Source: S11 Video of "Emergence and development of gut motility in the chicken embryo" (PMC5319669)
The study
The authors dissect guts from chicken embryos of embryonic days E5 to E9, record them by time-lapse to characterise any wall movement, and compare this with the presence of smooth muscle and enteric neurons. They also keep dissected guts in organ culture.

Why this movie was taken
To test the role of neurons without relying on drugs. A hindgut segment (from the cloaca to the junction of caecal appendix and ileum) was dissected at E5, when it is aganglionic (without enteric neurons), and cultured for 3 days in DMEM. Left panel: greyscale time-lapse of the cultured, unlabelled sample; the hindgut is on the right. 4 s per frame, printed clock 00:00 to 26:36 min:sec; scale bar 500 µm. Right panel: still image of a section of the same sample, fixed and stained after filming: smooth muscle α-actin red, βIII-tubulin (neuronal marker) green, over greyscale brightfield; scale bar 100 µm. The epithelium stains weakly and non-specifically in the green channel.

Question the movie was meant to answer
What, if any, movement does the cultured hindgut show over time, where and in what form, and what does the staining show in the same sample?

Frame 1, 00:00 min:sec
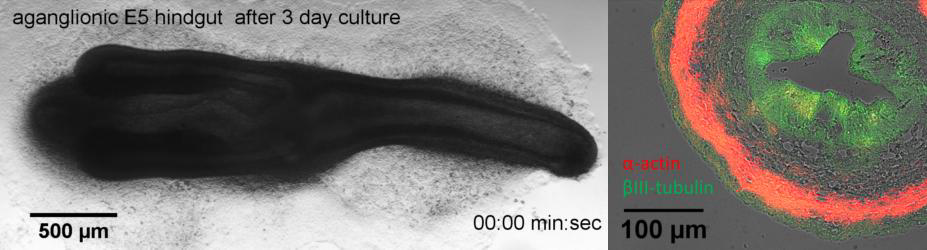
This explant is a length of embryonic gut with two blind caecal pouches flanking the midline gut tube at one end, and the hindgut running away from them as a single tube, narrowest beyond the caecal junction, to its cloacal end. The wall has an inner epithelium around the lumen, a mesenchyme layer, and an outer ring of circular smooth muscle. In a mature gut, enteric neurons coordinate that muscle, while pacemaker interstitial cells of Cajal help set its rhythm. Vagal neural crest cells, the main source of those neurons, are known to reach the chick intestine-colon junction at about E5.5 and to fill the colorectum by E8 [PMC12680748], so dissection at E5 should cut off their supply. The test is whether muscle that differentiated in culture can contract and propagate waves by itself, presumably through calcium signals passing between coupled cells.

The section, stained after filming, shows that the muscle did differentiate: α-actin forms a dense, continuous band in the part of the wall shown. No obvious βIII-tubulin-positive ganglia lie along it; the epithelial signal is non-specific, and the faint outer rim is ambiguous.

In the live view, the hindgut has smooth margins and no sharp constriction, but embryonic squeezes can be shallow, so one frame cannot tell a resting muscle from one that is starting to contract. The granular halo is probably mesenchymal cells that crawled out, suggesting living, adherent tissue.

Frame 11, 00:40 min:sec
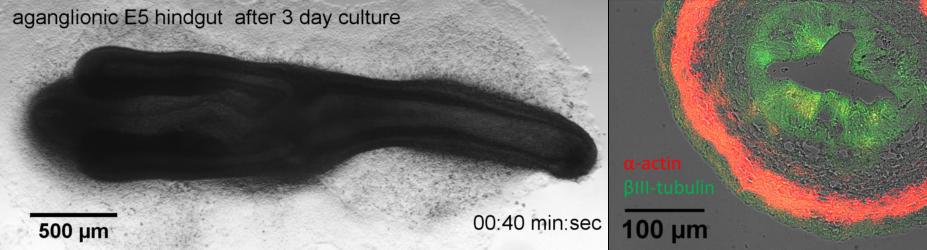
The hindgut muscle has already fired: a shallow ring-like squeeze begins roughly a third of the way from the caecal junction to the cloacal end and is tightest there at about 00:08. Opposite walls draw together by about 10 µm, in a tube roughly 400 µm wide, then re-open while the narrowing moves on toward the cloaca. It narrows the distal hindgut by 15-20 µm at about 00:20-00:24, fades short of the cloacal tip by about 00:30, and leaves the whole tube relaxed again at 00:40.

Both walls move inward together and the narrowing passes from place to place, which is what circular muscle firing in sequence would produce. Cell-to-cell spread of depolarisation would explain the travel; in E8-E12 chick gut such waves run at about 30 µm/s [PMC9465477], close to what this one does. The start and end of the interval look alike only because a full cycle of squeeze and recovery lies between them.

The gut and the loose cells around it also shift sideways together by about 10 µm, which is drift of the whole field and separate from the squeeze.

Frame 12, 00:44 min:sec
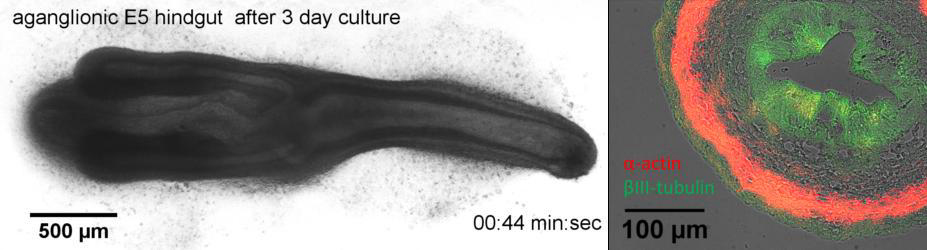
The hindgut muscle is in the pause between contractions: at 00:44 the middle of the tube, where the last squeeze began, has regained its full calibre, and the distal wall that narrowed at about 00:20-00:28 has re-expanded as well. Muscle that has just fired normally needs to recover before it can fire again; in embryonic chick intestine this refractory period is thought to last 10-60 s [PMC9465477], so a pause of this length is expected.

The apparent loss of the outgrowth around the tube is not cells detaching or retracting, because the whole field brightened at once and washed out the thin cell sheet, while its denser cells remain in place.

The stronger light shows the wall's layering more clearly along the distal hindgut. The central band is probably the lumen with its epithelium, and the flanking bands mesenchyme and muscle, which fits the concentric layers in the stained section. Those inner boundaries make good markers, because a ring-like squeeze should bring them together along with the outer margins.

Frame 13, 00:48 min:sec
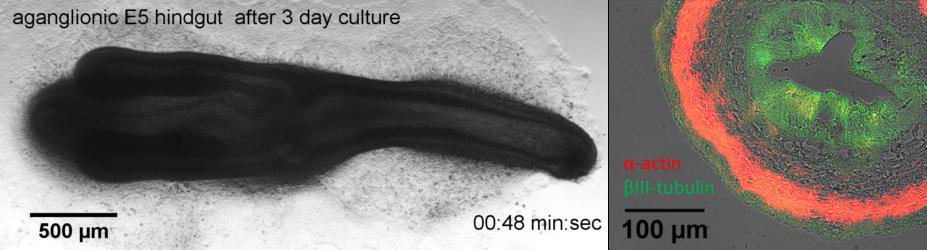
The pause is probably ending: the middle of the hindgut looks a few micrometres narrower than at 00:44, while the distal segment still has its full width up to the cloacal tip. A change this small, between frames of different brightness, is only a hint that the circular muscle is starting to shorten again where the first squeeze began.

The cell sheet around the gut reappears as the illumination drops, with its denser cells where they were, confirming that nothing detached at 00:44. Its outer edge is now clear a few hundred micrometres from the distal hindgut. Cells cannot crawl that far in 4 seconds, but over three days of culture it is an ordinary distance for migrating mesenchymal cells, so the sheet is probably accumulated outgrowth from the explant. Such a sheet may tether the gut, so a squeezing wall would have to pull against it and could tug nearby cells.

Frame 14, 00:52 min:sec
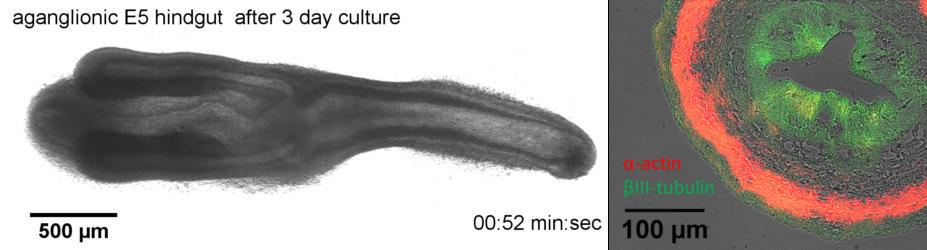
The hindgut muscle is contracting again: over roughly 400 µm of the middle hindgut, opposite walls have drawn together by about 10 µm, while the distal segment keeps its relaxed width. The squeeze starts in the same stretch as the one at 00:08, about 45 seconds later, so this region seems to lead a repeating rhythm. The field has brightened again as at 00:44, but brightness cannot explain a narrowing confined to one part of the tube, in which both walls and the dark lines flanking the core move inward.

A repeated starting point need not mean a special pacemaker. In excitable muscle the place that fired first is also the first to recover, so it is the likeliest to fire next, as modelling of embryonic chick gut suggests [PMC9465477].

The stronger light lets the pale core be followed almost without interruption from the caecal junction to near the cloacal tip. Between the caeca, the midline core follows a wavy course, probably bending or folding of the epithelium-lined tube acquired during growth in culture.

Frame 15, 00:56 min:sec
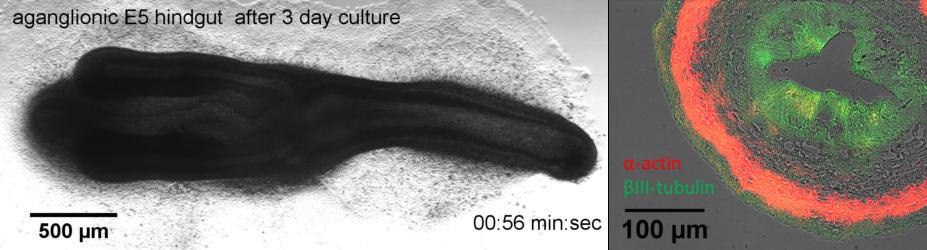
The hindgut's second contraction reaches its tightest point in the middle of the tube, about 10-12 µm narrower than at rest, and its front is already moving toward the cloaca: the next stretch of wall has begun to draw in while the far distal segment is still relaxed. The muscle between origin and caecal junction narrows at nearly the same time, so the squeeze spreads both ways from its starting point and faster on the oral side.

The illumination has dropped again, so the darker wall and core do not mean that the muscle has thickened or the lumen has closed. The loose cells at the lower margin merge with the wall in dim light, making it look slightly fuller there without any real widening.

The outgrowth is visible again and continuous with the gut's surface on both sides, which fits the idea that it tethers the tube. The walls can evidently pull inward despite it, at least by this small amount.

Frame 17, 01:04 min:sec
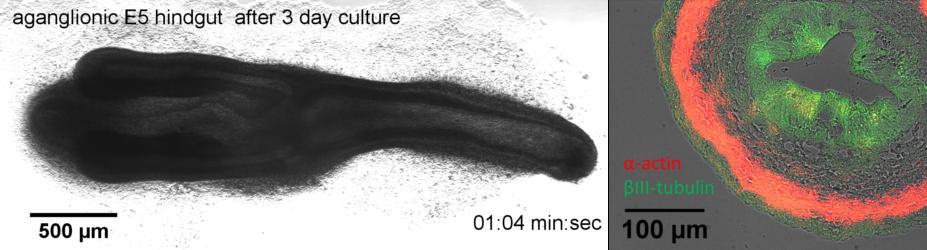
The second contraction wave is now in the distal hindgut: the walls there have drawn together by about 15 µm, while the middle of the tube, which led the squeeze, is already re-opening. Relaxation behind and narrowing ahead are the mark of a propagating contraction rather than of the whole tube tightening at once. The outgrowth fades only because the light has brightened again.

The front has moved a few hundred micrometres in about 10 seconds, close to the 30 µm/s known for E8-E12 chick gut [PMC9465477]. At 4 seconds per frame it advances only about a tenth of a millimetre between frames, so it can be followed continuously, though each squeeze is only a few per cent of the tube's width and is easily missed by eye.

If the section is representative and no nerve network is present, this muscle is both firing and passing the signal on without enteric neurons.

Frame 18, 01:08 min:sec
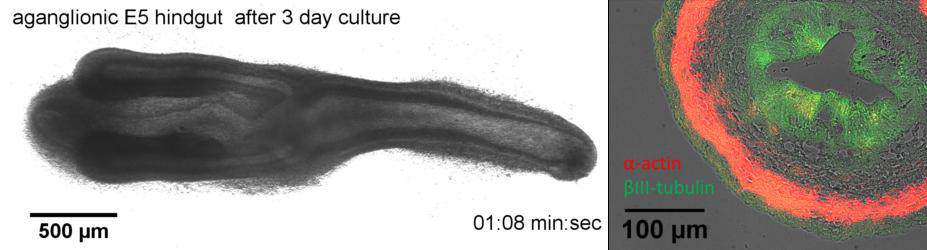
The contraction wave keeps running toward the cloaca: the distal hindgut is now narrowed by about 15-20 µm, a little nearer the tip than at 01:04, and the middle of the tube has almost re-opened. The cell sheet fades and the tissue pales only because the light has brightened further.

The cloacal tip stays about the same distance from the caecal junction, so the movement is mainly a ring-like squeeze. That suits the stage: in chick colon the circular layer differentiates by about E7, whereas a distinct longitudinal layer is reported by E12.5 [PMC12680748]. At about the equivalent of E8, circular muscle should act alone, which fits the single α-actin band in the section.

The brighter view shows a thin pale line within the wall, just outside the dark line on the upper side. It may mark a boundary between mesenchyme and muscle, though transmitted light alone cannot identify the layers.

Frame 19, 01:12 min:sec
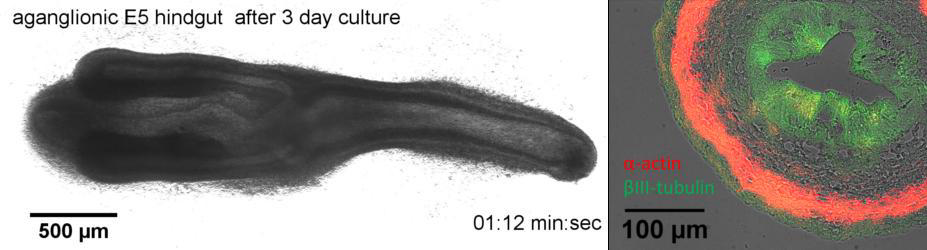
The wave is reaching the last part of the hindgut it will squeeze strongly: the narrowing has moved on toward the cloacal end, still 15-20 µm deep, while the walls behind it open again and the middle of the tube is nearly back to its resting width. From origin to here the front has taken about 15-20 seconds. The cloacal tip itself does not visibly constrict. The tissue looks darker and loose cells reappear along its edges only because the light has dropped a little.

The thin pale line within the upper wall persists in this dimmer view, and a fainter counterpart runs within the lower wall, also just outside the dark line. A matching line on both sides is what a ring-shaped layer would give when seen from the side, so this modestly supports a concentric tissue boundary, though which layers it separates remains a guess. The wall's inner pattern moves in with its margin, as it should if the whole ring is being squeezed.

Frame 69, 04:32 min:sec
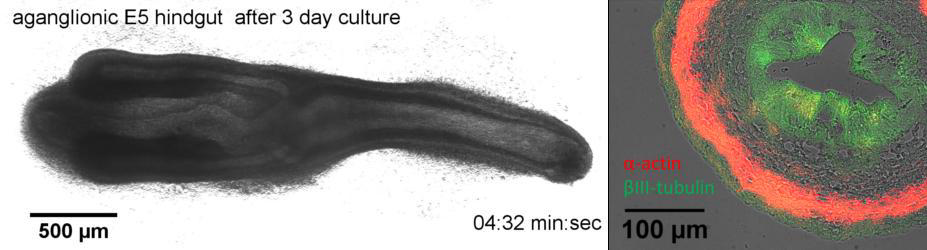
The hindgut muscle contracts rhythmically: five more waves pass between 01:12 and 04:32, one every 36-44 seconds. Each begins in the same middle stretch of the hindgut, narrows it by 10-15 µm and spreads both ways. Toward the cloaca it slows to about 25-30 µm/s and deepens to nearly 20 µm, then dies out a few hundred micrometres short of the tip; toward the caecal junction it is almost immediate. Nothing comparable crosses the caecal region yet.

As each ring tightens, the wall on either side is pushed away along the tube by several micrometres and then returns, so the squeeze also displaces neighbouring tissue. The regular interval, long compared with the squeeze itself, fits muscle that must recover before it can fire again.

A slow creep underlies the waves. The whole explant shifts about 15-30 µm toward its caecal end, but loose cells beside the distal hindgut shift at least as far the same way, so this is mostly movement shared with the surroundings, such as drift or medium flow.

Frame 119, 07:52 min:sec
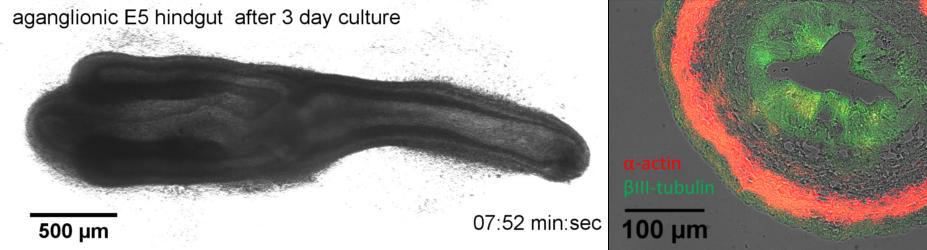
The hindgut keeps its rhythm, with six waves between 04:32 and 07:52 about 36-40 seconds apart, all starting in the middle stretch and narrowing the distal tube by about 20 µm. The new event is in the caecal region: at about 06:15-06:30 a contraction sweeps from the caecal junction toward the caecal tips and ileal stump, drawing the outer margins together by 6-11 µm. It begins 10-15 seconds after a hindgut contraction, so it may be a hindgut wave that got through the junction, where most stop. The caeca and midline gut overlap, so which of them contracts is not clear; caecal waves are known in E8 chick gut [PMC8874353].

The explant is also slowly deforming. The cloacal tip edges toward the caeca while the ileal end, which had been moving outward, now reverses, so the two approach by roughly 35-40 µm. The caecal end sinks as the distal hindgut rises slightly, so gentle bending contributes. Loose cells beside the distal hindgut move with it, so the tip's part in this may be shared drift.

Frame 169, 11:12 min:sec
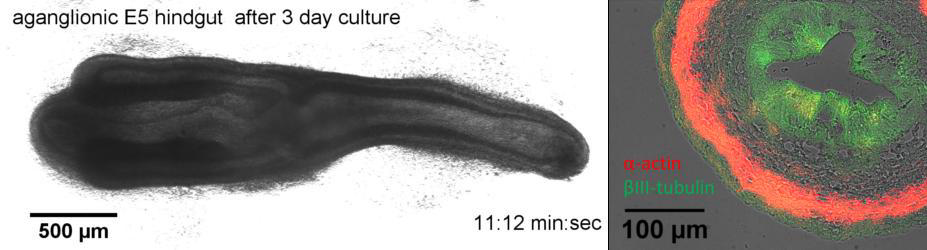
The hindgut muscle continues to fire steadily: five waves between 07:52 and 11:12, each 36-40 seconds after the last and still starting in the same place. The squeeze is now strongest in the distal hindgut, about 25 µm or 6% of its width, while the origin narrows by only about 12-14 µm. A second contraction crosses the caecal region from the junction toward the ileal end at about 08:00-08:20, and another is just starting at the junction as the interval closes. Most hindgut waves still fail to enter the caecal region, so the two are only intermittently coupled.

Between waves the explant keeps deforming: the caecal end draws roughly 20 µm toward the hindgut and sinks by a similar amount, while the cloacal tip barely moves along the axis. The rounded tissue between the caecal pouches, probably the cut ileal stump, also begins to show a curved internal contour, which hints at tilting. Muscle tone, pulling by outgrown cells or elastic recoil could each cause this slow part; the waves themselves come and go without leaving an obvious lasting change in hindgut calibre.

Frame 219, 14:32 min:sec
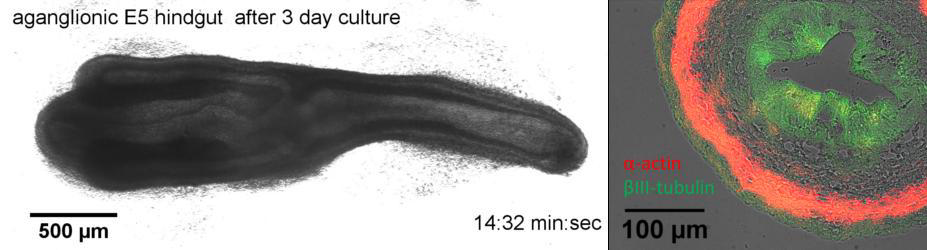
The hindgut delivers six more waves between 11:12 and 14:32, 32-36 seconds apart, each running from the middle of the tube toward both ends and narrowing the distal part by 20-25 µm. The caecal contraction that began at the junction passes toward the ileal end by about 11:30, and no further one follows in this interval.

On top of the rhythm, the distal hindgut swings sideways toward its upper wall by roughly 30 µm, mostly between about 12:20 and 13:24. Both walls and the core move together, so this is displacement of the tube and distinct from the squeezes. Loose cells and outgrowth on both sides of the distal hindgut move the same way, by roughly 10-40 µm or more, so the tube is carried with its surroundings: drift, medium flow, or a cell sheet moving as one with the gut.

Meanwhile the ileal end draws about 30 µm toward the hindgut, and the rounded stump moves more than the upper caecal pouch beside it. That difference cannot be drift and suggests local tilting or deformation of the stump.

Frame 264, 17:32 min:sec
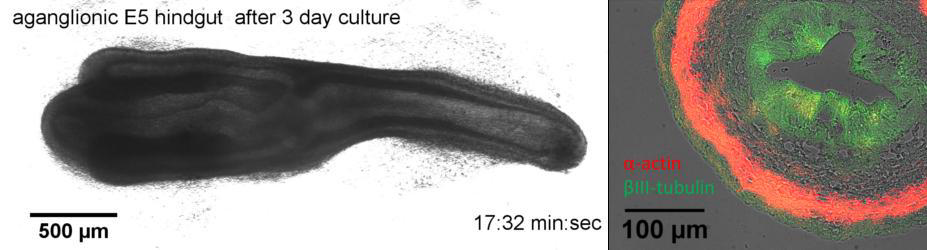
Rhythmic contraction continues in the hindgut, with four full waves between 14:32 and 17:32 at 36-40 second intervals, again from the middle stretch and about 20 µm deep distally. At about 15:30-15:50 a contraction again crosses the caecal region from the junction toward the ileal end, narrowing it by up to about 9 µm. Around that moment the explant jolts sideways, so the muscle's pull may briefly shift the whole attached tissue.

The slow deformation changes direction. The caecal end, which earlier sank, swings toward the upper wall by roughly 35 µm and the ileal end draws about 35 µm toward the hindgut, while the cloacal tip barely moves along the axis and rises about 15 µm. Just beyond the caecal junction, a curved pale profile becomes better defined, probably the epithelium-lined core bending or tilting into focus, because it stays in place and does not advance like the waves.

A one-way elastic relaxation explains the reversal poorly. Changing muscle tone, cell traction or yielding attachments are possible; loose cells beside the distal hindgut also rise by 20-25 µm, so part is shared movement.

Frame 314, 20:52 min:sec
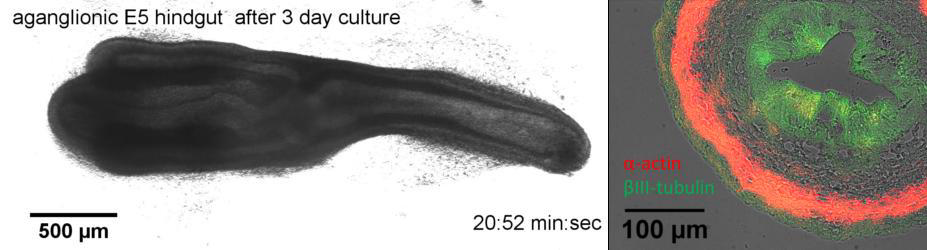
The hindgut muscle sends out six more waves between 17:32 and 20:52, mostly 36-40 seconds apart with one interval nearer 32, from the same origin and about 20 µm deep in the distal tube. A caecal contraction follows at about 19:25-19:50, travelling away from the junction toward the ileal end. The waves at the two ends differ: almost every cycle for the hindgut, and only one in several for the caecal region, so the junction probably blocks most excitation, or the caecal muscle is less excitable. In chick, smooth muscle at the caecal tips is the last in the gut to form, from E8.5 [PMC12680748].

Between squeezes the explant pivots almost as one piece. The caecal end continues its swing toward the upper-wall side by roughly 65 µm and draws about 40 µm toward the cloaca, while the cloacal tip moves the same way along the axis by about 20 µm and dips slightly. Loose cells near the distal hindgut move with the tip by a similar amount, so this slow movement is largely transport of tissue and surroundings together, and the rhythmic squeezes are the clear muscle activity.

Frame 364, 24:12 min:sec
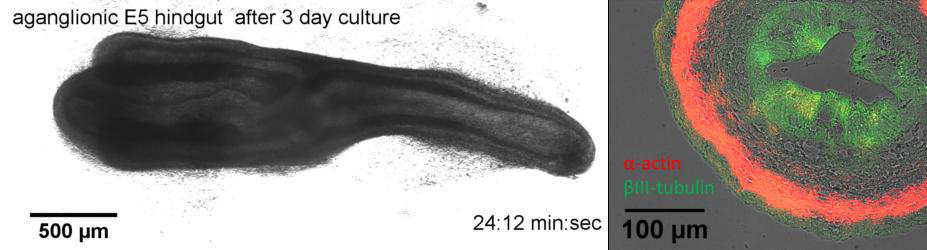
The hindgut stays rhythmic, with five waves between 20:52 and 24:12, but its timing briefly changes: one arrives only about 28 seconds after its predecessor, near 21:20, and the rest follow at 40-44 seconds. A caecal contraction crosses at about 21:10-21:40, more slowly than the earlier ones, at about 35 µm/s. The early hindgut wave coincides with it, so the two regions may have influenced each other, though one event cannot show that. Each hindgut squeeze still starts in the middle stretch and narrows the distal tube by about 20 µm.

The slow movement is nearly rigid. The ileal stump and cloacal tip both shift about 30 µm toward the cloacal side, the caecal end rises about 30 µm toward the upper-wall side and the tip dips nearly 20 µm, so the tube turns about a point within the hindgut. Loose cells near the distal hindgut shift 10-30 µm the same way, so drift, flow, or a sheet moving with the gut explains this creep better than muscle shortening. Muscle activity shows in the repeated squeezes, which reverse each time.

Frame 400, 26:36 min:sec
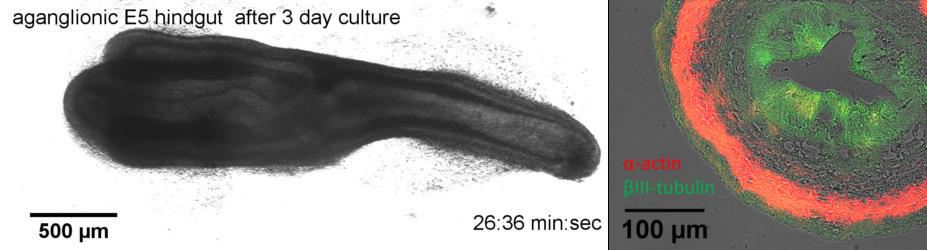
The hindgut muscle is still contracting rhythmically as the movie ends, with three further waves between 24:12 and 26:36, about 40-44 seconds apart. That is slightly slower than the 36-40 seconds of most earlier cycles, but each squeeze still begins in the middle of the hindgut, runs both ways and narrows the distal tube by about 20 µm, so the activity has not faded over nearly half an hour. No contraction crosses the caecal region in this interval.

The explant also keeps sliding toward its cloacal side and pivoting. The ileal stump and upper caecal pouch move by roughly 60 µm, the cloacal tip only about 30 µm while dipping slightly, so the two ends approach again by about 1% of the gut's length. Debris and loose cells beside the hindgut shift toward the cloacal side by roughly 40 µm, so much of the slide is drift or medium flow.

The section shows a smooth muscle ring without obvious neurons. Muscle that differentiated in culture can therefore, in this sample, generate and propagate contractions without a visible nerve network; the pacemaker behind the rhythm is not identified.

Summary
Gut motility needs smooth muscle that can contract. Neurons and interstitial cells of Cajal can coordinate or pace it, but muscle cells may also pass excitation directly between them. In this explant, the stained section shows a dense α-actin ring and no obvious βIII-tubulin ganglia, so muscle differentiated during culture without a visible nerve network.

The hindgut contracts rhythmically from the first seconds to the end. About 42 waves pass in 26:36, one every 38 seconds on average. Each starts about a third of the way from the caecal junction to the cloacal end and spreads both ways: almost at once to the junction, and at about 25-30 µm/s toward the cloaca. Both walls draw in by 10-15 µm at the origin and 15-25 µm distally, about 3-6% of the width, and the squeeze fades a few hundred micrometres before the tip. Six contractions cross the caecal region from the junction toward the ileal end, at about 06:15, 08:00, 11:10, 15:30, 19:25 and 21:10. Slow creep, pivoting and drift are superimposed; loose cells near the distal hindgut share much of this movement, but the two ends also approach by roughly 190 µm, about 6%.

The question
The movie answers it for this sample: the cultured hindgut shows repeated, propagating, ring-like contractions. One wave can be followed from the middle hindgut at 00:52-00:56 to the distal hindgut at 01:08-01:12. The staining shows an α-actin ring, no obvious ganglia, non-specific epithelial signal and an ambiguous outer rim. Together they support contractions that do not need enteric neurons. This fits chick guts deprived of enteric neurons or treated with tetrodotoxin, which still make waves [PMC8874353]. In another movie of this study, an E8 gut in calcium-free medium lacks the hindgut's rhythmic wall movement, which is present after calcium returns. One section cannot exclude scattered neurons elsewhere, and no stain here tests for interstitial cells of Cajal; in chick gut these are thought to begin pacing at about E14 [PMC9465477].

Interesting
1. The origin stays in nearly the same place for every wave. A local pacemaker could do this, but so could uniform muscle with a refractory period, because the site that fired first recovers first [PMC9465477]. The fixed origin is clear, its cause is not. Cutting the hindgut on either side of the origin and imaging calcium would test it.

2. Only six contractions cross the caecal region, each starting 10-20 seconds or so after a hindgut squeeze. They may be hindgut waves that got through a weakly conducting junction, or independent caecal activity, which is known at E8 [PMC8874353]. I am confident of the contractions, less of the link. Separating the caeca from the hindgut would decide.

3. The explant shortens without recovering, mostly in the caecal region and proximal hindgut. Sustained muscle tone, traction by outgrown cells, or tilting out of focus could each explain it. I am fairly confident of the shortening, but not of its cause. Three-dimensional imaging, with and without myosin inhibition, would separate these.

